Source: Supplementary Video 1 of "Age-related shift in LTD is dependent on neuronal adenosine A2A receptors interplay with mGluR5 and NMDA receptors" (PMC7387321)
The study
The authors raise the level of the adenosine A2A receptor (A2AR) in neurons, in transgenic rats and in culture, and test its effects on memory, synaptic transmission, plasticity and calcium.

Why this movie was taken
It is part of the calcium experiments. Primary neurons (hippocampus with attached cortex) from 18-day rat embryos were transfected with Venus-A2AR (about a third of cells take it up) and imaged a day later, at 14 days in vitro, at 37 °C. Cells were loaded with Fura-2 AM, excited in turn at 340 and 380 nm, with emission read at 510 nm; the F340/F380 ratio reports intracellular calcium. The A2AR agonist CGS 21680 (30 nM) is added to the medium. In these experiments ionomycin, a calcium ionophore, was added last as a viability check; whether the movie includes it is not stated. Colours are probably a ratio scale (blue low, towards red high), but no key is given. The green arrows are unexplained; they may mark transfected cells. Single panel; no clock, frame interval or scale bar.

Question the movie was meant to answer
Does intracellular calcium change when the A2AR agonist is applied, and does any response differ between transfected and non-transfected neurons?

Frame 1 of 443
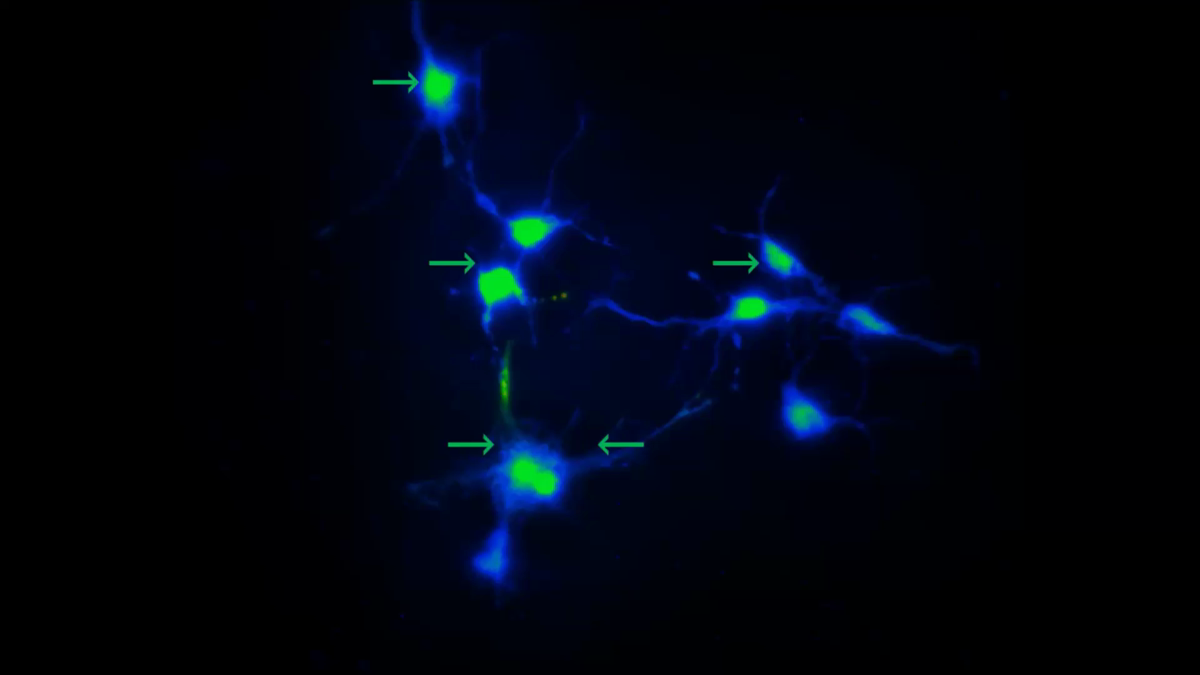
These are rat hippocampal and cortical neurons at two weeks in culture, an age at which such neurons have usually formed working synapses. About ten cell bodies send out branching neurites, some reaching neighbouring cells, so a calcium change in one neuron could be driven by synaptic input from another. Resting neurons hold cytosolic calcium near 100 nM by pumping it out and into the ER; voltage-gated channels, NMDA receptors and ER stores can raise it. A2AR normally couples through Gs-type proteins to cAMP and PKA (PMC8469578), which in other work enhances calcium entry through such channels. CGS 21680 will test whether activating the receptor does so here, and whether neurons carrying extra Venus-A2AR respond more.

The network is probably at rest before agonist: no cell reaches the presumed top of the scale, and neurites read low. Six soma centres, in the uppermost, central, right-hand and lower-pair groups, share one identical middle reading that drops abruptly at the cell edge. Six cells are unlikely to hold exactly the same calcium, so those centres are probably bright enough to saturate both excitation images, which pins the ratio; only the thinner cytoplasm and neurites around them can report calcium. The dimmer somata read between the two levels, where thickness and dye loading may contribute. One neurite segment above the lower pair and a few nearby puncta stand out, possibly as local calcium or receptor clusters. The arrows do not settle which cells are transfected, so each neuron is best judged against its own baseline.

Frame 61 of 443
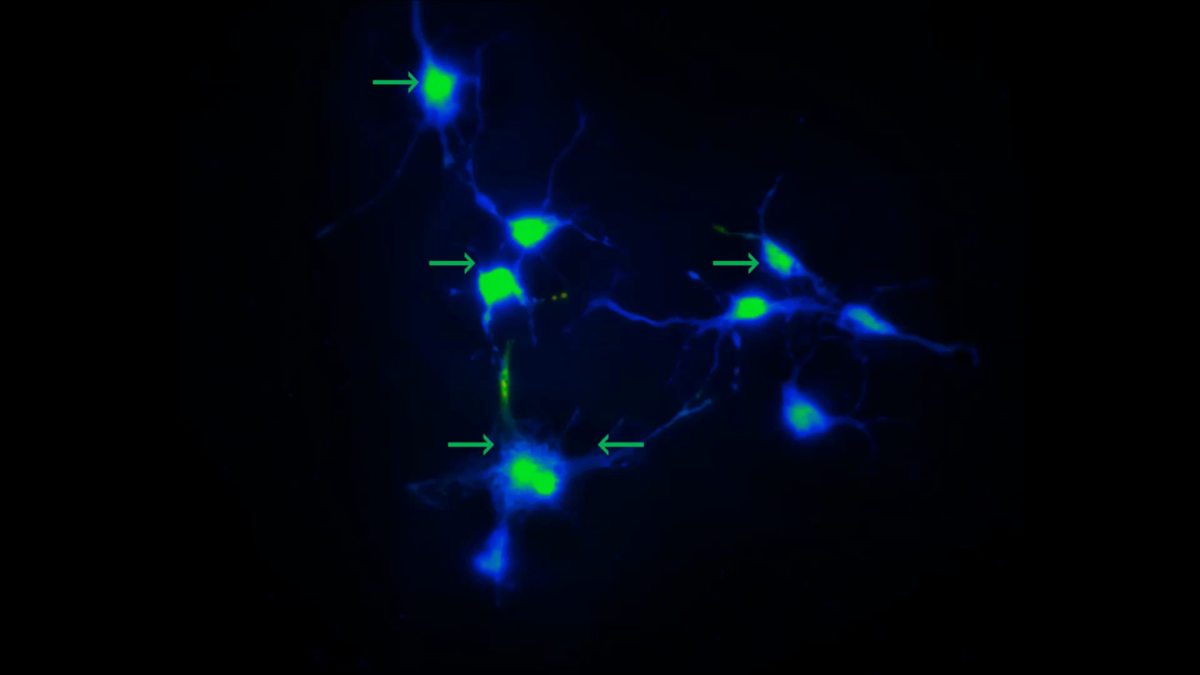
The neurons are holding their resting calcium steady: cytoplasm and neurites of nearly every cell, arrowed or not, keep their own level, so extrusion and leak look balanced, and there is no network-wide burst or clear somatic response to agonist, if any has been added yet. The pinned centres of the brightest somata could hide small changes.

The exception is local. The thin process leaving the arrowed neuron of the right-hand group shifts to a higher ratio, first near its far end by about frame 18, then along the process toward the cell body by about frame 36, after which it holds. Its soma only edges up, very slightly and slowly. A thin neurite has much membrane for little cytoplasm, so modest entry through synaptic or voltage-gated channels could raise calcium there with little effect on the cell body. A spike-evoked rise would normally decay within seconds, so this may be a sustained entry spreading inward, but ratios in so dim a process are also easily distorted.

The neurite segment above the lower pair and the nearby puncta persist with only slight flicker, which makes brief calcium events less likely there; lasting elevation, trapped dye or Venus signal remain possible.

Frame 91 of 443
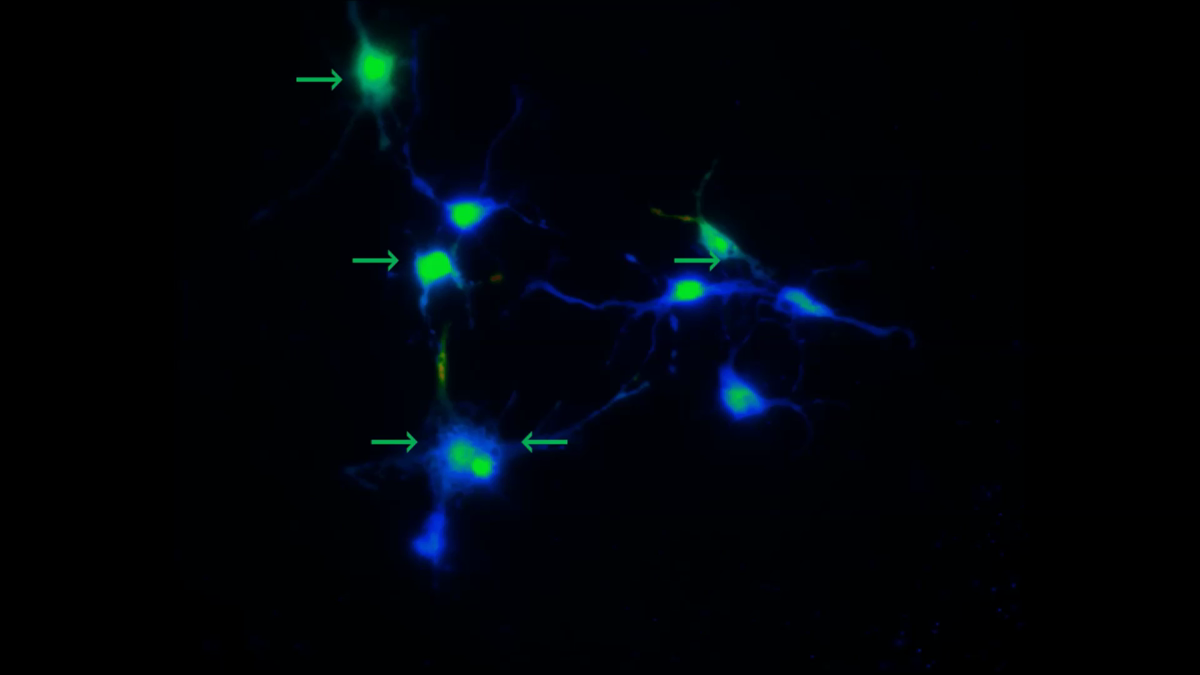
Two arrowed neurons now read clearly higher in cytosolic calcium, while their unarrowed neighbours stay near baseline. No soma responds through frame 90, and the change is already there in the next image. The uppermost neuron reads higher across its peripheral soma and proximal dendrites, and the arrowed neuron of the right-hand group does so from soma edge to neurites, including the thin process that shifted earlier. The central arrowed neuron rises slightly at its edge and in its short processes. The lower pair shows no somatic rise and its periphery even reads a little lower, though the neurite segment above it reads higher.

Neighbours in close contact stay low, which argues against a network burst and for a response within individual cells. This fits CGS 21680 activating extra A2AR, with cAMP and PKA perhaps promoting calcium entry, and makes it likelier that arrows mark transfected or responding cells. Agonist addition is not shown. In the same step the field jumps and the haze between the cells vanishes, so the recording was probably cut or the imaging conditions changed; this hides the true onset speed, and a changed background may add to the step in thin or dim regions.

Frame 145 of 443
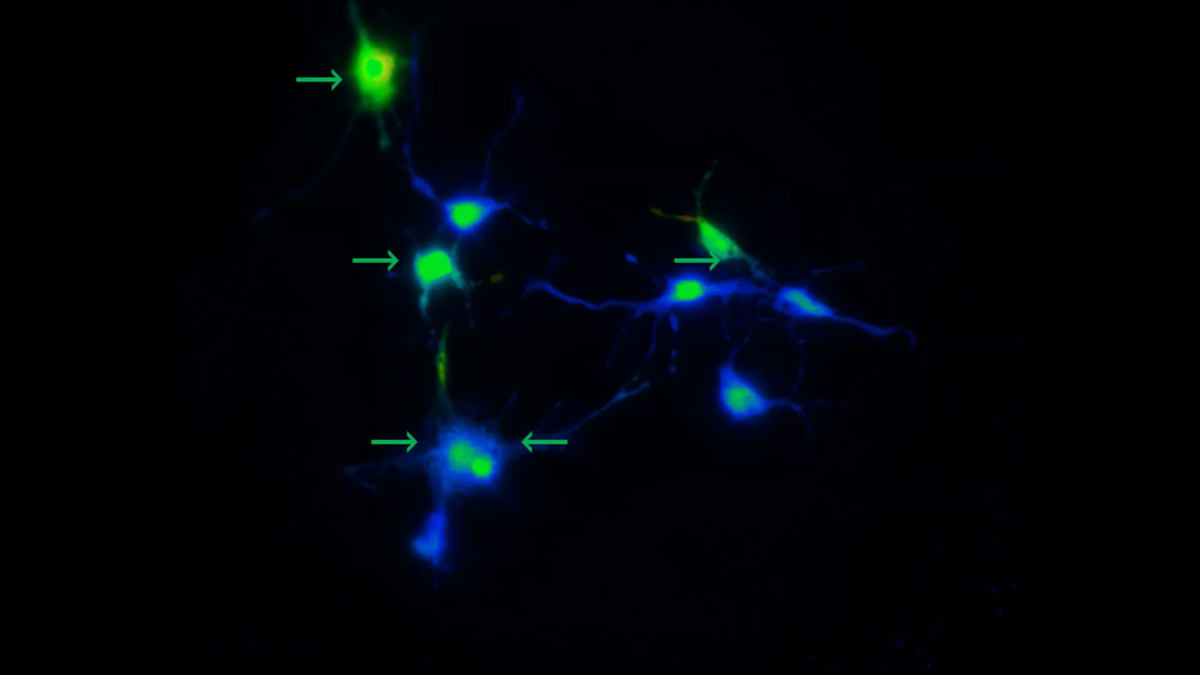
The responding neurons keep accumulating calcium rather than firing brief transients. The uppermost arrowed neuron climbs steadily from frame 91, and by about frame 136 a still higher rim appears in its soma, mostly on one side. The arrowed neuron of the right-hand group barely changes until about frame 130, then climbs, most clearly where its thin process nears the soma and then in the soma itself. The central arrowed neuron also climbs, steadily and by about as much as the right-hand one, in its short processes and the cytoplasm around its soma. Because the climb continues after the field jump, a disturbance alone is a less likely cause.

A slow rise without decay suggests entry or store release outpacing extrusion, as A2AR–cAMP–PKA signalling might produce by enhancing calcium channels, though the frames do not identify the source. The rim could be cytoplasm around a lagging nucleus, but detector saturation more probably pins the centre and hides responses in other bright somata; in the central neuron it leaves only the periphery to show the rise.

Unarrowed neurons stay nearly flat, including their neurites, so the response remains cell-selective. The arrowed lower pair also shows no clear rise, so arrows do not simply mark responders so far.

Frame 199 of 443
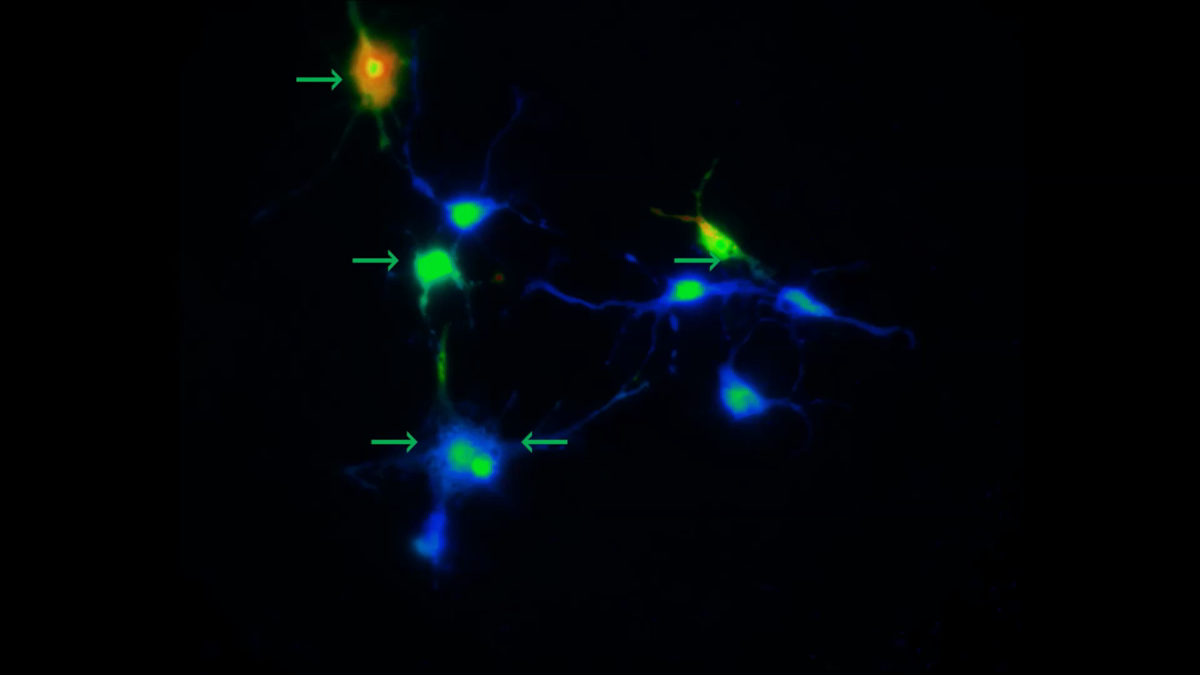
Three arrowed neurons are still gaining calcium without recovery, so entry or release continues to exceed pumping and buffering. In the uppermost neuron, the high-ratio rim closes into a ring by about frame 162, widens to nearly the whole soma by about frame 181 and keeps climbing, leaving only a small centre that itself begins to rise. Nuclear calcium usually equilibrates within seconds, so this shrinking centre is probably detector saturation being relieved as the 380 nm signal falls, rather than a lagging nucleus.

The arrowed neuron of the right-hand group now follows clearly: a higher reading appears where the thin process joins the soma by about frame 160, then extends through much of the cell body by frame 199. Dendritic entry could produce that order, as could the thinner region being measured more faithfully. The central arrowed neuron rises at a similar pace, through its short processes and the edge of its soma, while the neuron touching it stays low.

The lower pair and unarrowed neurons show no comparable rise. Ionomycin should raise calcium in every cell, so it is unlikely here. Differing A2AR expression could explain the staggered responses, but calcium overload in stressed cells is not excluded.

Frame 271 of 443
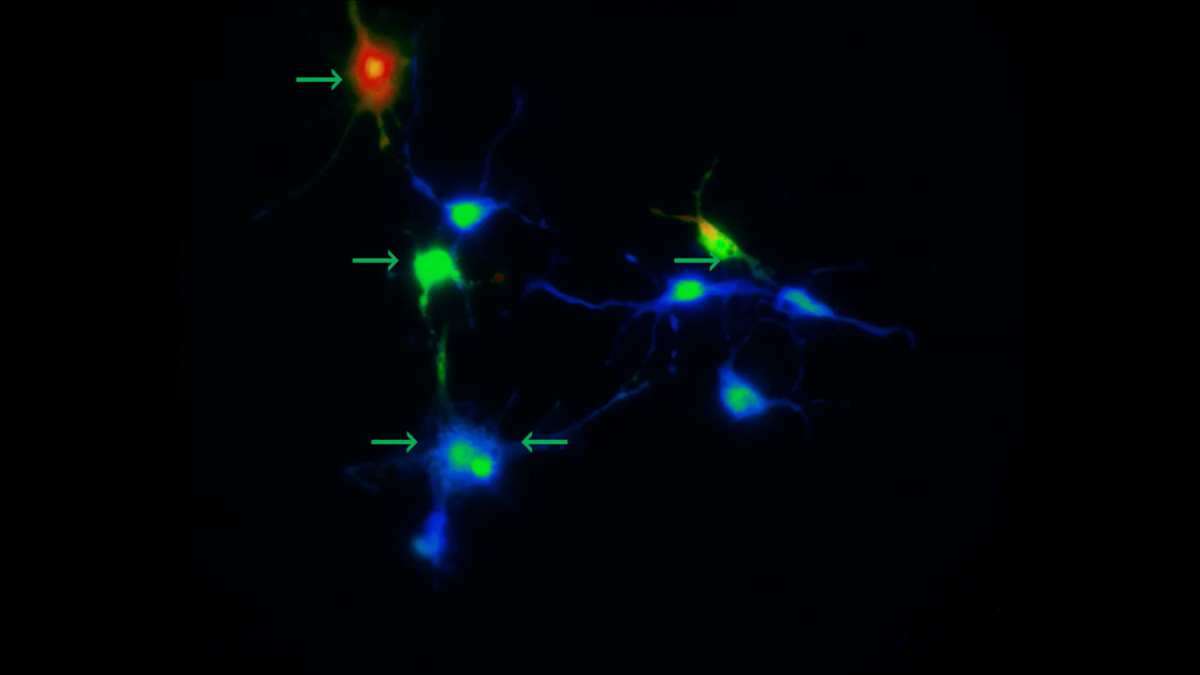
The uppermost neuron approaches a very high calcium plateau, the arrowed neuron of the right-hand group has levelled off lower, and the central arrowed neuron keeps climbing, so the three responders now differ in how well they balance entry against removal. In the uppermost cell, the soma rises toward the presumed top of the scale, fastest up to about frame 235 and hardly at all after about frame 252. Its thin dendrites, which read lower, go on rising to frame 271, so entry probably still exceeds removal there, and the soma's plateau may partly reflect Fura-2, which binds calcium tightly, nearing saturation. The lower centre of the soma rises too, so that region is not isolated from the response. The soma and dendrites keep their shape, so no overt damage accompanies the load.

The right-hand neuron's steady plateau, from about frame 205, suggests that entry and extrusion now match at a higher set point. The central arrowed neuron's rise is no longer small: its short processes and soma edge now read close to its pinned soma centre, so its outline almost merges with it.

The lower pair and unarrowed neurons drift only slightly, so sustained calcium in the responders is not visibly recruiting their neighbours.

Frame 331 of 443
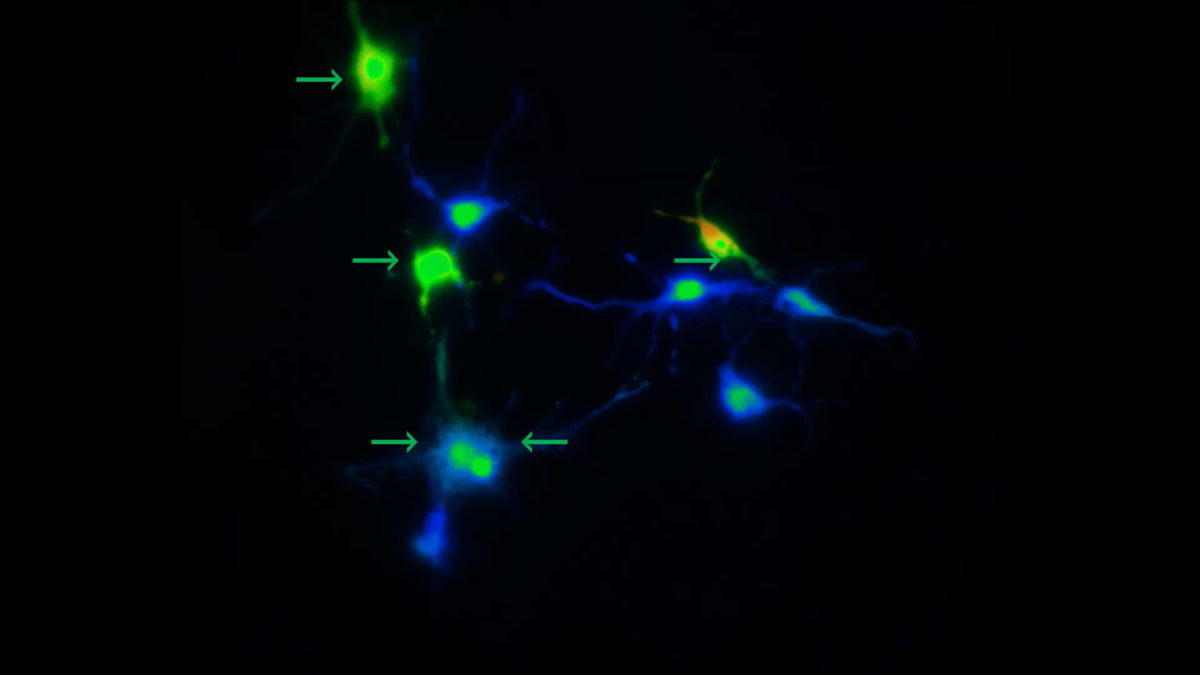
The uppermost neuron has lost part of its calcium load: its soma and dendrites drop sharply in one image update, at frame 277, then drift slowly lower. If real, entry has waned, through channel inactivation or A2AR desensitization, letting membrane pumps, exchange and ER uptake win. The soma by frame 331 is back only to the level it had near frame 160 on the way up, so much of the load remains. Its shape stays intact, which argues against terminal calcium overload here.

In the same step, the arrowed neuron of the right-hand group rises through most of its soma and then holds, while the far end of its thin process falls. The central arrowed neuron gains a thin higher rim. The neurite segment above the lower pair falls, making fixed Venus signal or trapped dye less likely there, while the pair's peripheral cytoplasm steps up modestly and goes on rising slowly to frame 331. The far-right unarrowed neuron, next to a process of the right-hand responder, also steps up a little in soma and process.

Opposite directions argue against a uniform rescaling, but so many changes in one update suggest a shared trigger: probably a gap in the recording, since a faint spot also appears beside the lower pair at that moment, or a solution change. The speed of the fall therefore cannot be judged. Other unarrowed neurons stay near baseline, so ionomycin remains unlikely.

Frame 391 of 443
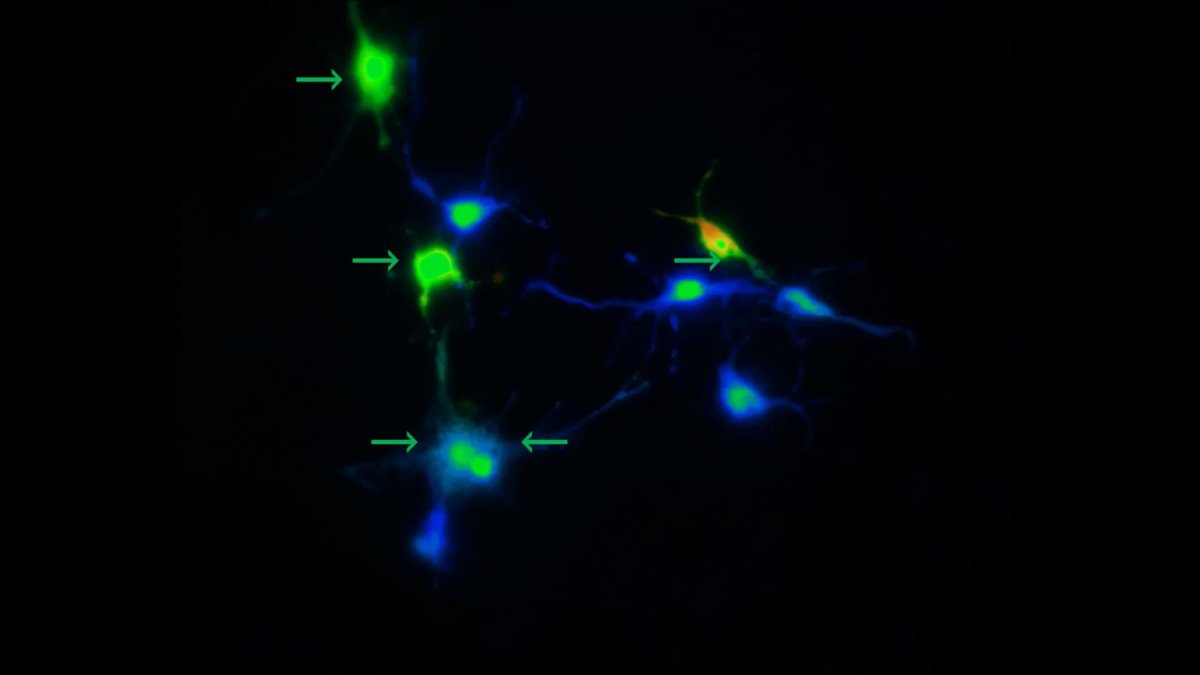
The uppermost neuron keeps clearing calcium, slowly now, while the arrowed neuron of the right-hand group holds its high load. In the uppermost cell, the soma eases gradually between frames 331 and 391, and its rim becomes harder to tell from the pinned centre. It is still far above rest: the rim reads about as it did near frame 150 on the way up, and the dendrites fall even less. Because this tail runs smoothly, with no jump, it supports real recovery rather than only a cut in the recording. A slow tail after a fast fall is common when residual entry or calcium leaking back from mitochondria works against the pumps, though neither is visible here.

The right-hand neuron's soma stays high, or edges slightly higher, with only a slight easing at the far end of its thin process, so its entry still matches removal at a raised level. If agonist remains in the bath, the difference probably lies within the cells, such as A2AR level, desensitization or pumping capacity.

The central neuron keeps its thin rim. The lower pair's peripheral cytoplasm goes on creeping upward, a late and modest response that makes its arrows less of an exception. Unarrowed neurons show no clear change, so there is still no sign of an ionomycin response.

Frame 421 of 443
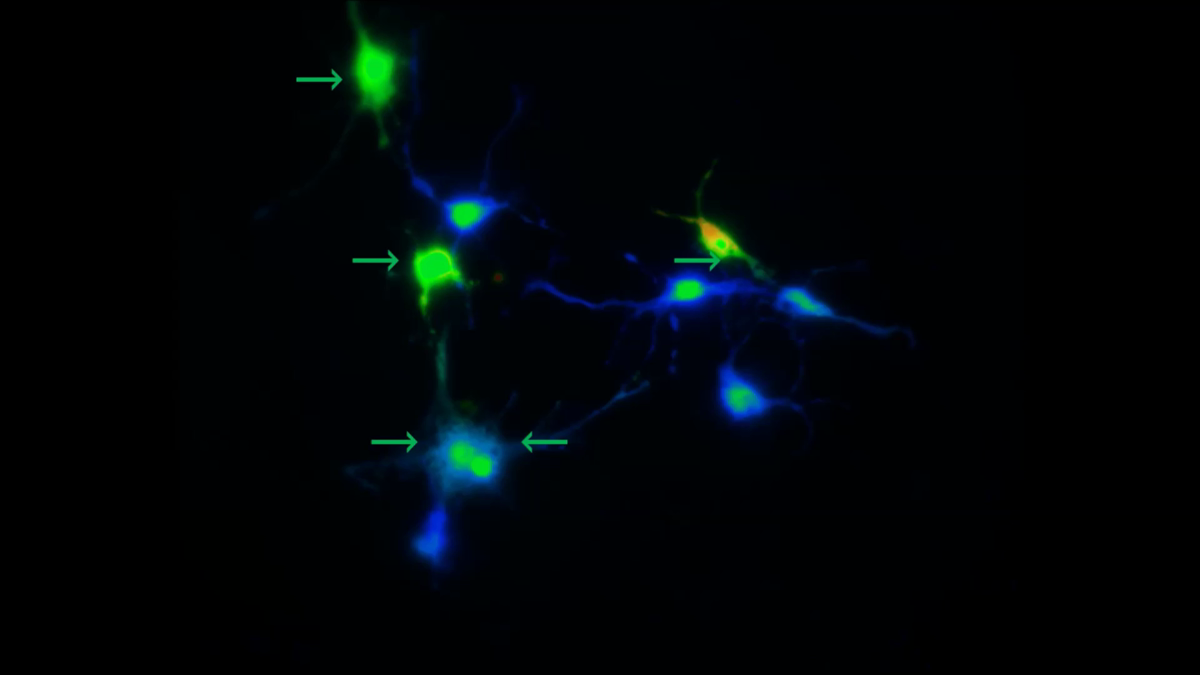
The uppermost neuron's recovery is slowing while still incomplete: the last of its higher rim fades into the pinned centre, gradually and without a jump, yet its peripheral soma and dendrites remain well above their resting level. Extrusion and uptake probably now nearly match a continuing entry, so this cell's load was partly reversible, which weakens the idea of irreversible overload without showing a return to rest.

The arrowed neuron of the right-hand group still holds most of its load. From about frame 402 its soma and upper processes read slightly lower, first at the edges, which may be the start of clearance, but the change is small. If it is real, this cell may be following the uppermost one with a delay, through weaker pumping or longer-lasting receptor signalling, rather than holding a permanent new set point.

The central neuron keeps its thin rim, the lower pair holds its modest late rise, and unarrowed neurons stay flat. With no shared rise in all cells, nothing here indicates ionomycin, so the viability of the quiet neurons remains untested and their silence cannot be firmly assigned to low A2AR.

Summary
Neurons keep cytosolic calcium low by balancing entry and store release against pumping and uptake. From frame 1 to 90 the cells held their own baselines, apart from the right-hand arrowed neuron: one thin process rose from its far end by about frame 18 and then toward the soma, which edged up very slightly. At frame 91, after a field jump and loss of background haze, the uppermost and right-hand arrowed neurons read higher. The uppermost kept loading until about frame 252, fell sharply in one image update at frame 277, then declined slowly; at the end its peripheral soma and dendrites still read far above rest, so recovery was only partial. The right-hand neuron climbed from about frame 130, levelled off by about 205, stepped up at 277, stayed high and began to ease only after about frame 402. The central arrowed neuron climbed steadily from 91 to 276 in its processes and soma edge, by about as much as the right-hand one through frame 199, stepped up at 277 and held. The lower pair rose modestly, mainly from frame 277 on. Unarrowed neurons stayed nearly flat, except for a small step in the far-right one at 277. A2AR–cAMP–PKA enhancement of calcium entry would fit this, but no frame identifies the source.

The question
The movie answers partly. Calcium rises during the recording and differs between cells: frames 199 and 331, each against frame 1, show large sustained rises in three arrowed neurons, while unarrowed neighbours barely change. If the arrows mark transfected cells, this supports a stronger response with extra A2AR. However, Venus is not shown separately, agonist addition is not marked, and the onset coincides with a field jump and a change in background. The arrowed lower pair responds late and weakly. The brightest soma centres share one fixed reading, probably because the signal is saturated, so somatic responses could be missed in arrowed and unarrowed cells alike. No vehicle, antagonist or identifiable ionomycin step is present.

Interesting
First, the responders follow different time courses: at frame 277 the uppermost falls while the right-hand and central neurons rise. Receptor level, desensitization or pumping capacity may differ. The divergence is fairly certain, its cause is not, and the shared timing probably reflects a gap in the recording or a solution change. Matching uncut, timed traces to Venus level in each cell would test this.

Second, the right-hand neuron's thin process shifts first at its far end, by frame 18, and later its somatic rise starts where that process joins, by about frame 160. Calcium may enter in the neurite first. Confidence is low, because dim processes give poor ratios. Faster, unsaturated imaging with local agonist application and channel blockers would help.

Third, large sustained loads hardly recruit contacting neighbours: the unarrowed neuron touching the central responder stays low, and only the far-right one, beside a process of the right-hand responder, rises a little. This suggests a largely cell-autonomous response or weak synaptic coupling. Confidence is moderate for the processes and low for saturated somata. Paired recording, or imaging with tetrodotoxin and glutamate-receptor blockers, would separate these.

